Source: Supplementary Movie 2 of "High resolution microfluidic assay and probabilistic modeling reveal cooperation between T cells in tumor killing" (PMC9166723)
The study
The authors form single mouse B16 melanoma spheroids in Matrigel droplets (about 50 nl) held on a microfluidic chip, add cytotoxic T cells by fusing a second droplet, and follow T cell behaviour and spheroid fate by time-lapse microscopy. The T cells are CD8+ OT-1 cells, whose receptor recognises an ovalbumin peptide; spheroids are of ovalbumin-expressing (B16-OVA) or wild-type B16 cells.

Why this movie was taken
It is a close view of one spheroid and the T cells near it. T cells express GFP (green); the spheroid is unlabelled. Left: bright field with green overlaid. Right: the same view after edge detection, with green overlaid, to help judge whether a T cell is on or off the spheroid. Widefield imaging of a single plane, so cells can be out of focus. The printed clock runs from 0 to 285 min over 286 frames (about 1 min per frame). Scale bar 20 µm. The caption does not say which B16 line is shown; probably B16-OVA.

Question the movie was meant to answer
How do T cells move in the gel and at the spheroid, and does their movement depend on where they are?

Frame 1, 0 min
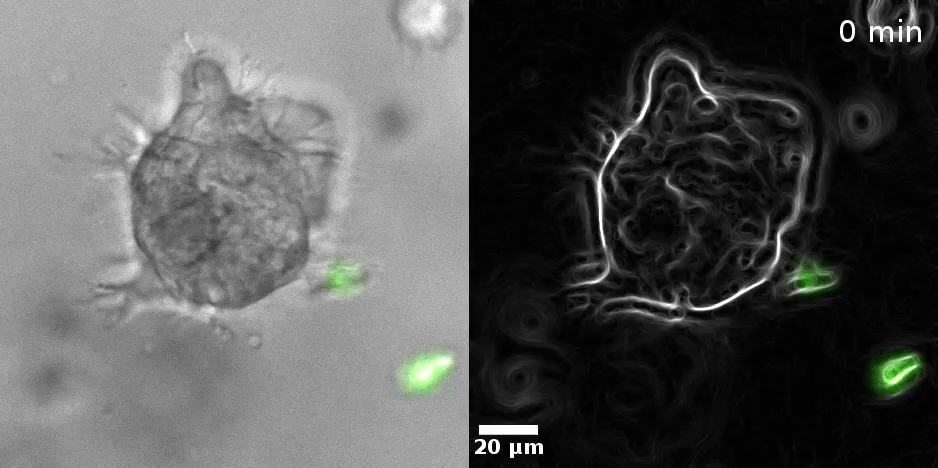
The melanoma cells are packed into a compact spheroid about 70-85 µm across that is still intact and anchored in the Matrigel. Its edge is smooth and continuous along much of the flank, as expected of cohesive cells under cortical tension. Elsewhere, tumour cells extend fine spikes, probably actin-based, and branched processes into the matrix; one cell or lobe bulges outward, and a thinner sheet spreads along the side facing it.

The GFP-expressing cells are OT-1 CD8+ T cells. In gels, such cells typically crawl in an amoeboid way, driven by actin flow and rear contraction, with little need for strong adhesion. If their receptor meets the ovalbumin peptide on MHC-I, they normally slow, form a synapse and release perforin and granzymes. If this is the B16-OVA line, the spheroid should offer that stop signal, so the test is whether T cells change speed, turning or residence on reaching it.

Two T cells are in view, neither clearly on the spheroid. One lies a few micrometres off its flank, with the edge-detected outline still separate; the other is tens of micrometres away in the gel, elongated and so probably polarised for migration. A single frame cannot show direction, and one focal plane cannot exclude contact above or below. No tumour damage is evident.

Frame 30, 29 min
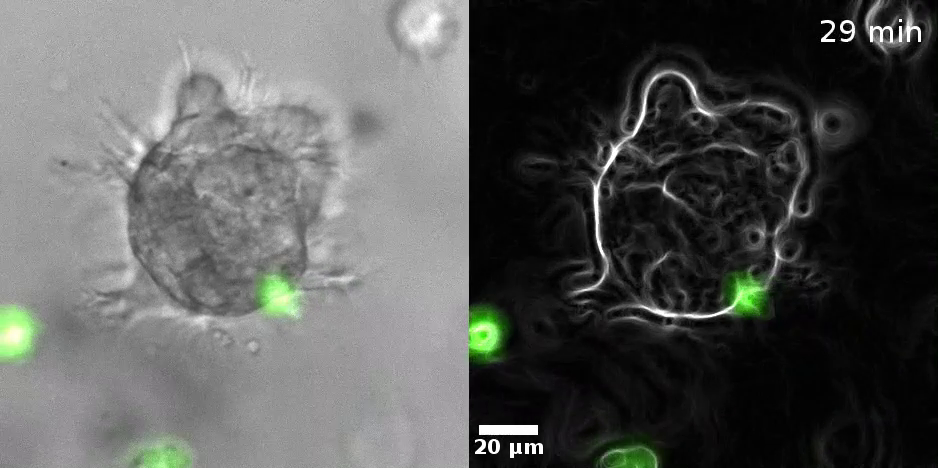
A T cell has reached the spheroid and slowed as it did so. The cell first beside the flank moved outward by 5 min, exposing a melanoma process behind it, so the earlier reading of a clear gap probably missed contact with that process. By 10 min the two T cells overlapped in projection, so I cannot tell which one then approached the tumour. That cell stretched out with its long axis toward the spheroid at 19 min, met the edge by 24 min and overlapped it at 29 min, while the other faded out of focus.

Its displacement fell from roughly 3-4 µm/min in the gel to 1-2 µm/min at the edge, and it became compact. This fits adhesion or early antigen-driven arrest, but a physical barrier or movement out of plane could do the same. Two more T cells have entered the field. The spheroid remains intact; small rounded bulges on the nearby flank were present before contact, so they are not evidence of killing.

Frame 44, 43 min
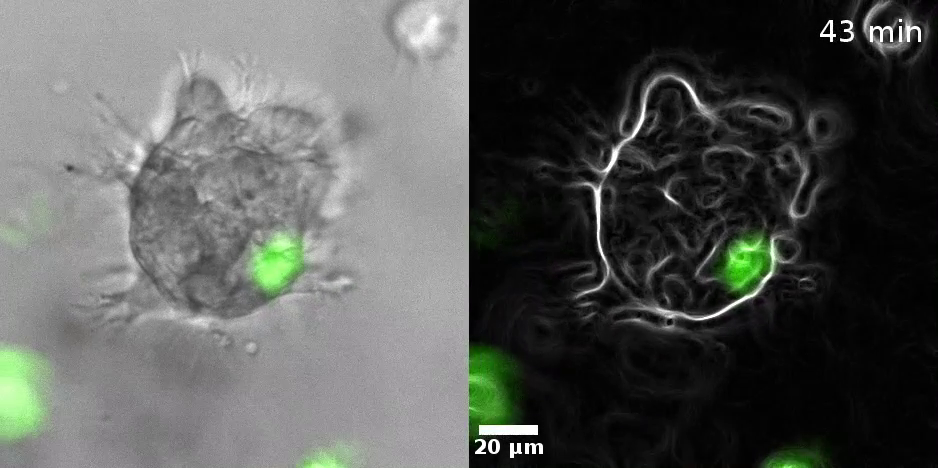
The T cell crosses the spheroid's margin and then nearly stops, so its pause at 29 min was not the final arrest. It stretched inward across the edge by 31 min, moving about 3 µm/min, and by 34 min most of it lay within the outline. From then on its centre drifted at roughly 0.5 µm/min while it became broader and rounder. The melanoma edge now runs unbroken outside it. The edge was therefore no lasting barrier, although one plane cannot tell crawling over the surface from squeezing between tumour cells.

T cells in the gel remain motile: one travels at about 5-9 µm/min in projection, and another passes the flank at 4-5 µm/min before leaving focus without turning toward the tumour. The stop is thus local, probably reflecting adhesion or antigen recognition with synapse formation, though confinement could also slow the cell. Another T cell has entered the field. The spheroid shows no clear damage, so a stop of about ten minutes is not yet evidence of killing.

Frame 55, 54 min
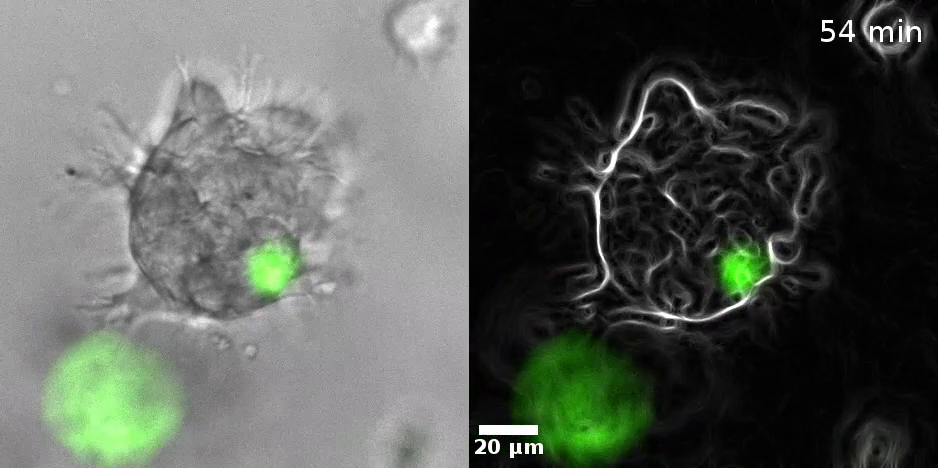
The T cell at the spheroid stays arrested: its centre moves only about 2-3 µm in 11 min, roughly 0.2 µm/min, and its body becomes slightly more compact and rounder just inside the melanoma edge. It has now been held within the outline for about 20 min, which favours a sustained stop, such as adhesion or a synapse, over a brief pause. Trapping between tumour cells remains possible, and no marker here reports receptor signalling.

From about 50 min, some 16 min after the T cell came to lie inside the outline, a curved dark rim appears around its inner side and is clearer by 54 min, as if a melanoma profile up to about 20 µm across had rounded up against it. This could be a tumour cell drawing in its edges at the contact, or being pushed aside; a cell border coming into focus could look similar. The outer melanoma border stays continuous and nothing detaches, so killing is not shown.

T cells in the gel keep moving. One advances at about 3 µm/min in projection toward the spheroid's flank, while its blur widens from roughly 27 to 47 µm. That is the cell leaving the focal plane, not growing, so contact with the tumour cannot be inferred. Two others leave the field.

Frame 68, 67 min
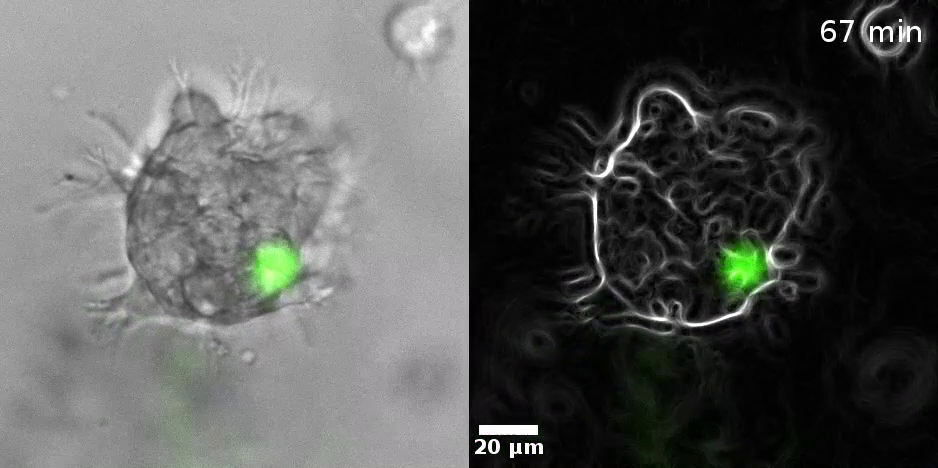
The T cell at the spheroid remains arrested while the T cells in the gel keep moving. Its centre shifts only about 1-2 µm in 13 min, roughly 0.1 µm/min, and it stays compact just inside the melanoma edge, now for more than 30 min. So long a hold strengthens the case for firm adhesion or an antigen-driven synapse, but mechanical trapping would look the same, and without a second spheroid line for comparison antigen dependence is untested.

The curved melanoma rim beside it persists through the interval, changing shape, so it is not a passing flicker. A tumour cell rounding at the contact, or indented by the T cell, would fit; neither proves injury, and the spheroid stays cohesive. On the flank beyond, the border changes from lobed to straighter, suggesting protrusion remodelling or a focus shift.

The other GFP-positive T cell drifts alongside the flank as its blur dims and almost vanishes by 67 min. It probably migrated further out of the focal plane; loss of GFP through death is less likely because the blur was already spreading. A defocused, faint or unlabelled cell also moves rapidly through the gel, perhaps another T cell.

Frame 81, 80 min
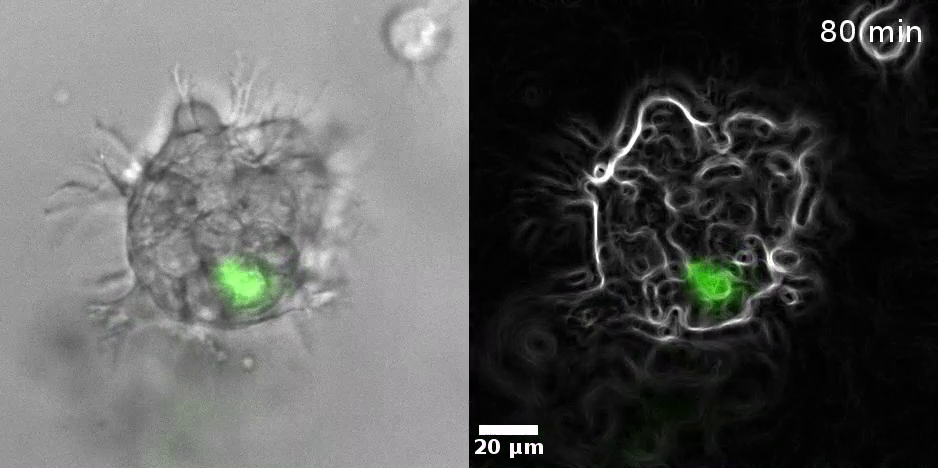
The T cell ends its long arrest and begins to crawl again, but stays within the spheroid. It extends a lobe deeper along the margin at 69 min, is elongated by 71 min, and partly draws back by 74 min. It then travels about 10 µm in 6 min, roughly 1.5 µm/min, keeping inside the melanoma edge. This stretch, retraction and advance suggests renewed polarity, probably through actin-driven protrusion and rear contraction. The cell was therefore neither permanently trapped nor held in one lasting synapse. It may be disengaging from one target and scanning neighbours, although no marker shows antigen contact, and crawling over the surface remains possible.

The rounded melanoma profile that bordered the T cell before it left stays behind, nearly 20 µm across, and by 77-80 min it has a sharp rim and smaller rounded contents. It is therefore part of the tumour and not the T cell's own outline. Other melanoma contours sharpen too, while the isolated cell in the gel does not, so a shift of the whole focus is a weaker explanation than local rounding or loosening; uncovering may add to it. In 3D co-culture, more than 90% of single OT-1 contacts with ovalbumin-expressing B16 cells leave the target alive (PMC8410835), so moving on need not follow a kill. The spheroid stays cohesive, and killing remains unproven. The defocused T cell in the gel fades further.

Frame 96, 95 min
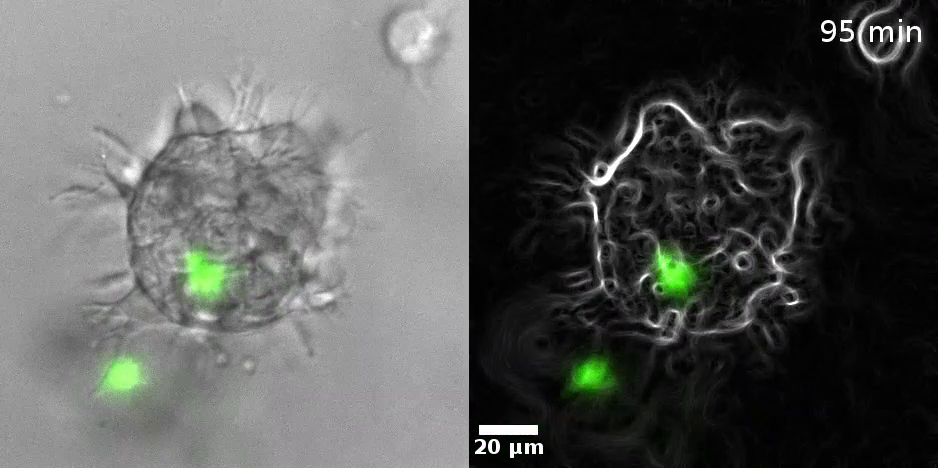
The T cell on the spheroid keeps crawling at a slow, fairly steady 0.7-1.1 µm/min, covering about 13 µm in 15 min without crossing back over the melanoma edge. It elongates along its path at 88 min, draws in by 90 min and has a lobe pointing toward the interior by 95 min. This fits continuing actin-driven search while adhering to or squeezing between tumour cells, so the release from arrest was not a brief wobble.

A second T cell enters in focus and moves through the gel at roughly 8 µm/min between 88 and 90 min, then at about 3 µm/min toward the spheroid as it becomes compact. It slows while its body is still some 10-15 µm from the main edge, so a turn, gel resistance or vertical motion is likelier than antigen arrest, though fine melanoma processes lie nearer.

Melanoma cell outlines become finer-grained and small ring-like profiles stand out along the T cell's former site. These could be blebs or vesicles from stressed cells, but focus could produce them too; the spheroid remains cohesive.

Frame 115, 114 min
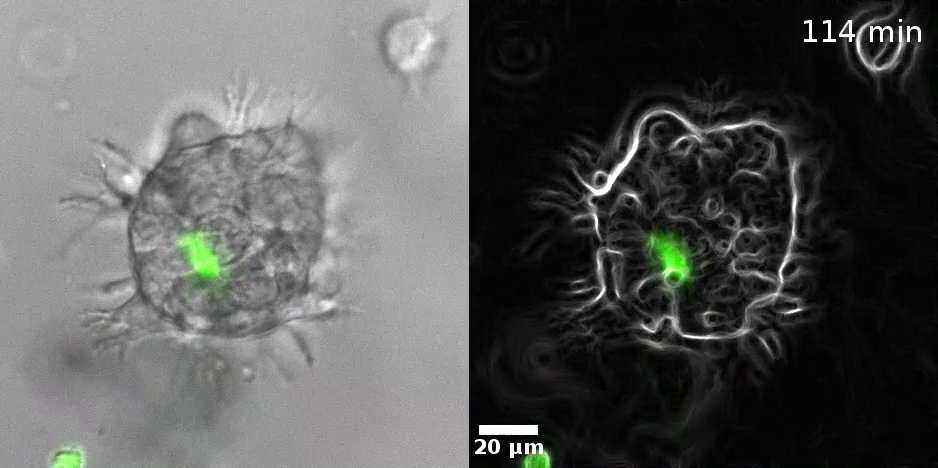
The T cell on the spheroid shifts from crawling to near-stalling. It elongates along an inward axis and advances about 7-8 µm by 108 min, roughly 0.6 µm/min, then makes no further net progress through 114 min while remaining stretched and narrowing. Sustained polarity with little displacement suggests firm adhesion, renewed engagement with a tumour cell, or squeezing against neighbours; this plane cannot separate these. A small ring-like profile appears at its outer end from 108 min and could be a tumour bleb, a vesicle or part of the T cell's own rear.

The gel T cell that had slowed near the spheroid turns away. It barely moves at 97-99 min, then heads back out into the gel at about 6 µm/min, blurring as it goes, and leaves the field by about 105 min. Its pause beneath the melanoma processes, without visible contact with the main edge, was thus a turning point and probably not antigen arrest. Another passes through the gel at about 2-6 µm/min in projection and exits without turning toward the tumour, keeping the contrast between fast gel migration and slow movement at the spheroid.

The melanoma border straightens on the far flank, probably by edge remodelling or a focus shift, and the spheroid remains cohesive.

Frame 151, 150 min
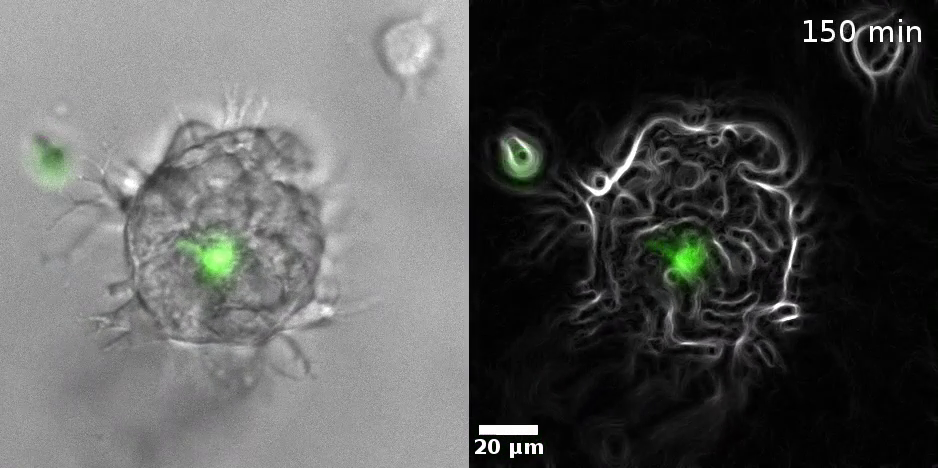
The T cell on the spheroid settles into a second slow phase, well inside the outline. It drifts inward by about 7-8 µm until 138 min, roughly 0.3 µm/min, then makes almost no headway. Its body rounds up, but a thin arm reaches back toward the flank at 126 and 150 min, so it is probably still probing, or leaving an adherent rear. Renewed engagement with a tumour cell or confinement would both fit.

T cells in the gel stay fast. One slows to about 2.5 µm/min and rounds up near the tips of the melanoma processes, then curves off at about 4 µm/min and leaves the field. Another approaches the flank at about 3 µm/min, blurring near the processes by 150 min. Proximity to the tumour alone therefore did not hold the first cell.

From about 132 min a cleft deepens beside a melanoma lobe about 20 µm wide. Its steady growth suggests real remodelling or loosening, but it lies some 40 µm from the tracked T cell, so direct killing by that cell is unlikely.

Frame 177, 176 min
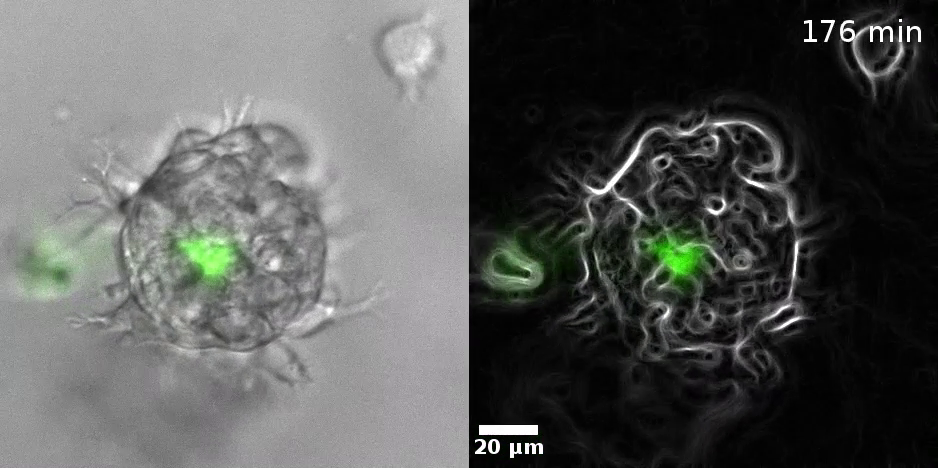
The T cell on the spheroid stays locally held, yet its cortex remains active. It moves back about 5 µm toward the flank by 159 min, regains most of that by about 170 min, then slips back again slightly, while its body broadens and changes lobes. Probing around a fixed contact, probably with a tumour cell, fits better than a rigid trap or a quiescent cell.

The gel T cell turns at the tips of the melanoma processes at 154 min, follows the flank at roughly 3 µm/min, and becomes angular and branched at 163 min. It then slows to about 1 µm/min, still some 20 µm from the main edge. It may be adhering to processes, but vertical motion could contribute; a second diffuse GFP signal beside it is probably another T cell below or above focus.

The cleft does not clearly deepen further. More rounded profiles appear across the melanoma surface, possibly blebs or rounding cells. The isolated cell in the gel keeps its focus, so a large focus shift is less likely, but the spheroid remains cohesive and death is unproven.

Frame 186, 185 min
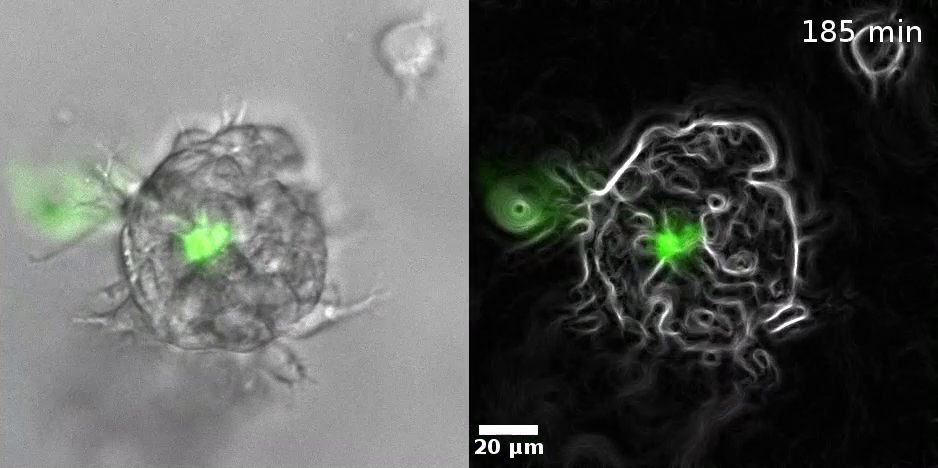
The T cell on the spheroid loosens from its local hold and creeps again. It stays in place until about 179 min, spreads several short lobes by 180 min, then shifts about 5-6 µm along the tumour toward the spiked shoulder by 185 min. It averages 0.6 µm/min and ends with a lobe pointing inward. Its contact was therefore not fixed; repeated weak protrusion with partial adhesion, or squeezing past neighbours, fits better.

The T cell that had lingered near the processes leaves outward at roughly 3 µm/min and is out of the field by about 182 min, so its pause was not a lasting arrest. A fine melanoma process about 30 µm long lies along its former path; it may have served as a track or brief anchor. The second, defocused T cell becomes clearer beside the shoulder and then stalls in projection, but contact is uncertain.

Some rounded tumour profiles seen at 176 min vanish within minutes while the outer border holds. They suggest dynamic blebbing or slight focus changes more than stable dead fragments.

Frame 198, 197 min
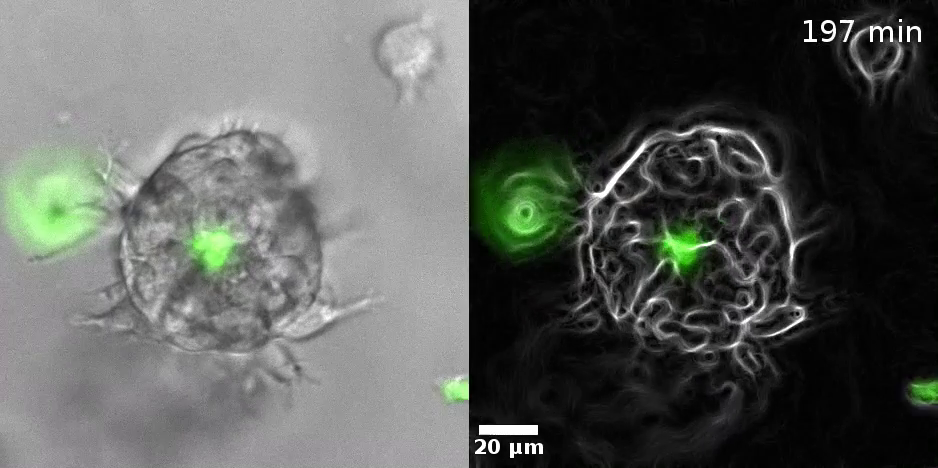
The T cell on the spheroid slows again and rounds up. Its centre moves only about 3 µm in 12 min, roughly 0.25 µm/min, as a two-lobed body becomes triangular by 193 min and compact by 197 min. The creep seen at 185 min was therefore brief. Renewed adhesion or engagement with a tumour cell would fit, as would confinement between neighbours.

The cleft beside the melanoma lobe, sharp until 191 min, fills and loses its outline by 193 min, leaving an almost continuous border with blurred, dark material over the gap. So fast a change suggests a tumour cell bulging or shifting in from another plane, not healing by growth. The cleft was thus not irreversible loosening, and it remains far from the tracked T cell. Ring-like profiles again come and go within minutes, consistent with blebbing but not proof of death.

Among the processes by the shoulder, the defocused T cell hardly moves, creeping about 2-3 µm inward as a compact dark disc. The GFP blur around it more than doubles in total signal and widens while the disc itself stays unchanged, so a second, brighter T cell has probably moved over or under it, out of focus. Another T cell enters the gel in focus between 195 and 197 min.

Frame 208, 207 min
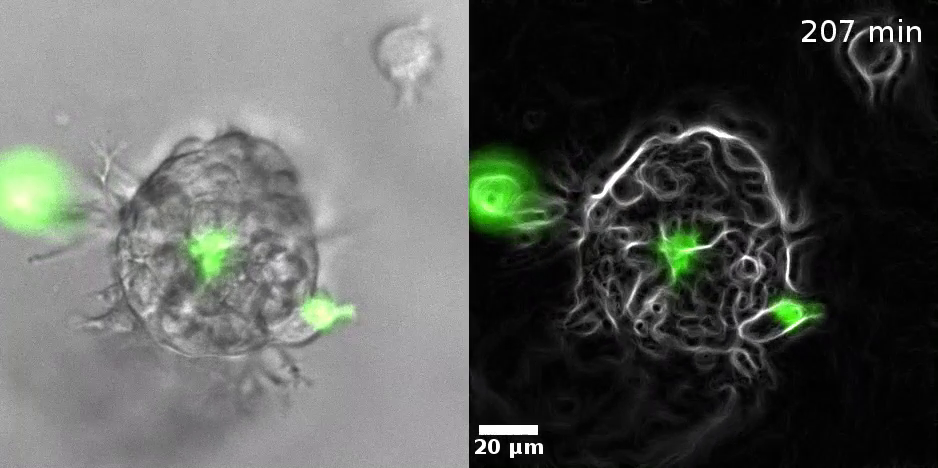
A new T cell makes clear projected contact with the spheroid by way of a protruding melanoma cell. It crosses the gel at roughly 6-9 µm/min with a narrow trailing end, reaches the tip of the melanoma process by 202 min, and slows to about 2 µm/min as it turns broadside by 204 min. It then sends a lobe over the protrusion, is dumbbell-shaped at 205 min, and moves about 9 µm inward by 207 min, its rear still trailing outside. The process may give it a foothold, and the waist suggests a tight gap in the matrix or a local grip. The pause was probably reorientation; there is no arrest yet, and its target's outline holds.

At the opposite shoulder two overlapping T cells draw apart at 200-207 min. The bright, out-of-focus one drifts outward at about 0.8 µm/min. The dimmer one, which had waited among the melanoma processes as a dark disc, becomes elongated and creeps inward along them at about 1-2 µm/min, so it had paused without losing interest in the tumour; the processes may serve as its track. The T cell deeper in the spheroid extends short arms but shifts only 1-2 µm, still locally held.

A ring-like melanoma profile 7-8 µm across persists from about 199 min, longer than the earlier transient ones. It could be a bleb, vacuole or rounding cell, but it lies away from the new contact and began before it.

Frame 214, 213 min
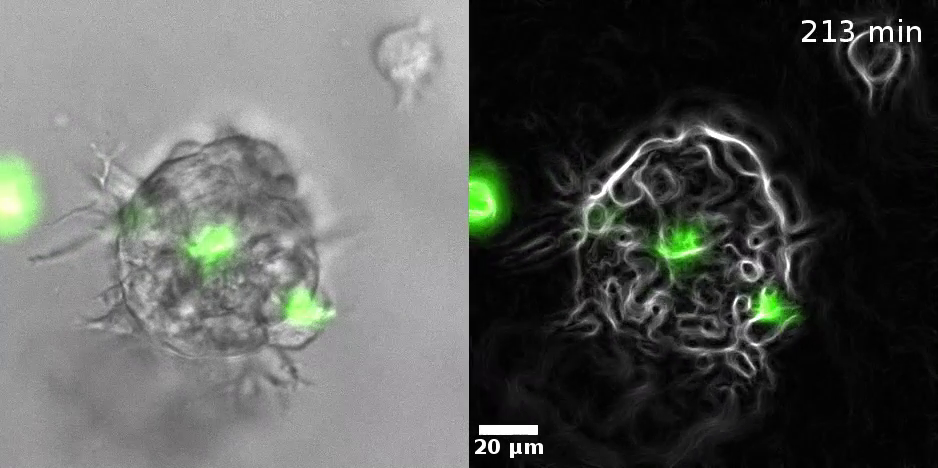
The newly arrived T cell commits to the spheroid and slows. It creeps about 5-7 µm inward, roughly 1 µm/min compared with 6-9 µm/min in the gel, with little progress after 211 min. Its waist disappears as the body fills out beside the protruding melanoma cell, while a short tail still trails outside. This fits the rear catching up after a narrow passage, then adhesion or early antigen engagement, or resistance from packed neighbours. Its melanoma neighbour remains in place.

At the opposite shoulder a further T cell reaches the tumour. The dim, elongated cell that had been creeping along the melanoma processes speeds up to about 4 µm/min, and its faint GFP crosses onto the shoulder at 210-211 min and stays there, overlying a rounded profile that was already visible. Its continuous path in from the gel makes GFP-filled debris unlikely, although it lies out of focus and true contact is inferred. The bright defocused T cell meanwhile keeps moving outward at about 1 µm/min and is partly out of the field, so only one of the pair was drawn in or captured.

The deeper T cell draws in its arm and becomes compact, so its shift of about 2 µm is partly a change of shape.

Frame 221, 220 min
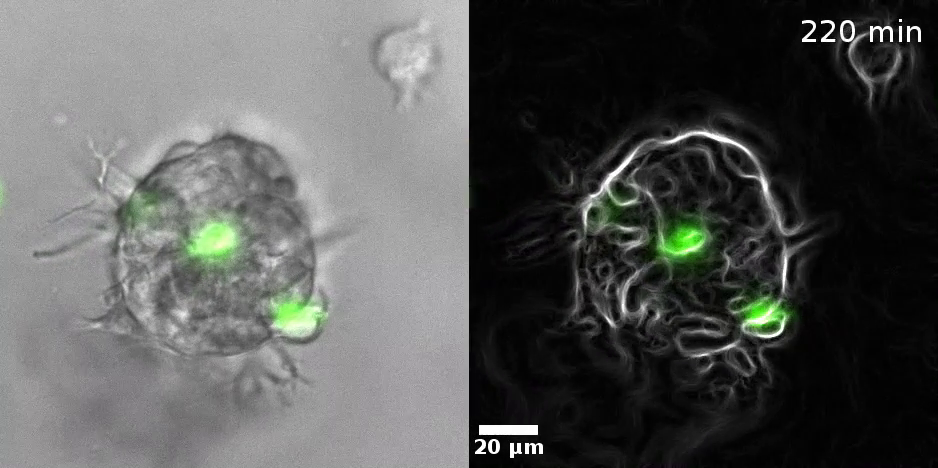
The newly arrived T cell is settling at the protruding melanoma cell. It creeps only about 3-4 µm along the tumour margin, roughly 0.5 µm/min, so it has halved its speed again since entry. Its trailing tail shortens and its body broadens across the protrusion, as expected if the rear has caught up and the cell is spreading on a contact. Adhesion or early synapse formation would fit. Beneath it the protruding lobe takes on a more compact, rounded contour by 218-220 min; the melanoma cell may be retracting, but the T cell's own edge could produce this outline, so it is not yet evidence of injury.

The deeper T cell stays oval and moves only about 1 µm. At the opposite shoulder, the faint GFP shifts inward by about 3 µm while the rounded profile beside it stays, favouring a separate dim T cell over GFP-filled debris. The defocused T cell has almost left the field.

The ring-like melanoma profile present since 199 min breaks up and fades by 220 min, so it too was probably a reversible bleb or a focus-dependent contour.

